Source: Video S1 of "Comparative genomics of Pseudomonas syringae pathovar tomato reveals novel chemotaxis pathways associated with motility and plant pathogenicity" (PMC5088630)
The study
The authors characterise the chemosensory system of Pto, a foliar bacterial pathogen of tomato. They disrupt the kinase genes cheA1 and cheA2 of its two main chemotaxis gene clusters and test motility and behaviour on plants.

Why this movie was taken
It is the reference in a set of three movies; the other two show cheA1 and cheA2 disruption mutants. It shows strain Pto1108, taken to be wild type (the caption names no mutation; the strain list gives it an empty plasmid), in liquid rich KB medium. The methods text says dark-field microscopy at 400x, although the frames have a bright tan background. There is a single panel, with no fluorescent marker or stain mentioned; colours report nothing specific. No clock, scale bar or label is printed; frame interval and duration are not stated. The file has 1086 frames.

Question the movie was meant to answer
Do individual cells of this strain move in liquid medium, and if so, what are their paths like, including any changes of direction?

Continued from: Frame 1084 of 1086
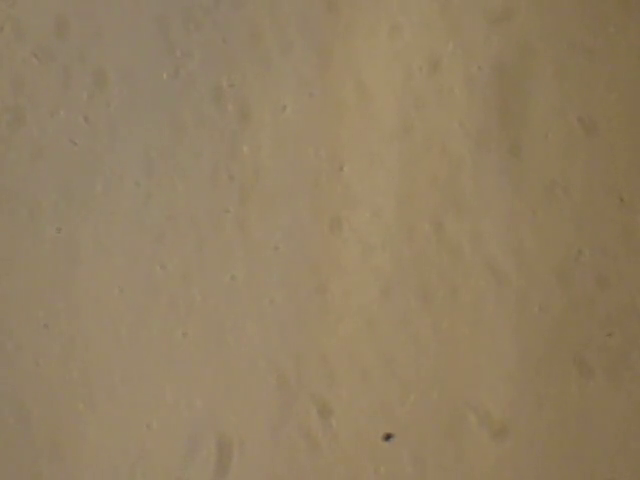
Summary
Pto cells swim as individuals, each probably driven by polar flagella that push or pull the rod along its long axis. From other pseudomonads, CheA-to-CheY phosphorelay sets how often the motor switches; neither flagella nor signalling is visible here. Times are frame numbers because no interval is given.

Fast and slow cells share the view throughout. The fastest cover roughly a quarter to half a body length per frame, while the typical followed cell covers about a tenth of that or little more, and some stay in place. Clear runs appear from about frame 35. Near 138 to 148 almost all cells lose contrast at once, a recording loss rather than a cell response. Runs then cross the field in all directions to the end: about ten body lengths around 427 to 463, a long arc (802 to 931), and about twenty body lengths at 1043 to 1085. Cells also meet briefly and part (by 532 and 643), and one that had sat still sets off (595). No lasting change in the population's behaviour is evident.

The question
Yes, individual cells move under their own power. Rods travel many body lengths with their bodies aligned to their paths, on different headings at once, beside nearly stationary cells. Cells tracked across the field show no consistent net movement, so drift contributes little. Paths are mostly straight or gently curved.

Several cells change direction. The clearest reversals, with the body backing up along its own axis, are around 83 to 99, 353, 693, 960 and 1055; weaker candidates lie around 230 and 600. Others pause and leave on a new heading (689 to 721, 953 to 965), and at least one turns sharply without a visible stop (221). I saw no clear tumbling. Without a timescale or scale bar, absolute speed and reversal rate cannot be given, and any role for CheA1 or CheA2 needs the mutant movies.

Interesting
1. Two rods run, halt for about ten or more frames while the body swings, then run on a new heading (by 724 and by 970). Motor pausing could let Brownian rotation reset the direction. In *P. putida*, motor stops can halt the cell (PMC5711944). Confidence is moderate that the pauses are real, since the bodies keep turning, but glass contact could cause them. High-speed tracking with labelled flagella, away from surfaces, would test it.

2. Reversing cells often go faster one way than the other: slow then fast around 960, fast then slow around 1055. In *P. putida*, pushing and pulling speeds were not detectably different, but swimming with the tuft wrapped round the body is slower (PMC5711944), so the slow leg might be a wrapped mode; a weakly driven or surface-hindered leg is the alternative. Confidence is low to moderate, from a few cells. Flagellar imaging would identify each mode.

3. One rod follows a smooth arc for about a dozen body lengths (802 to 931), while other cells scarcely travel. The curve may reflect swimming near a surface. A slow cell is not necessarily a non-swimmer: one that had stayed in place for about ninety frames swam off at 595. I am fairly sure of the uneven behaviour, but unsure of its causes. Three-dimensional tracking, flagellar staining and a non-flagellated control would separate these explanations.

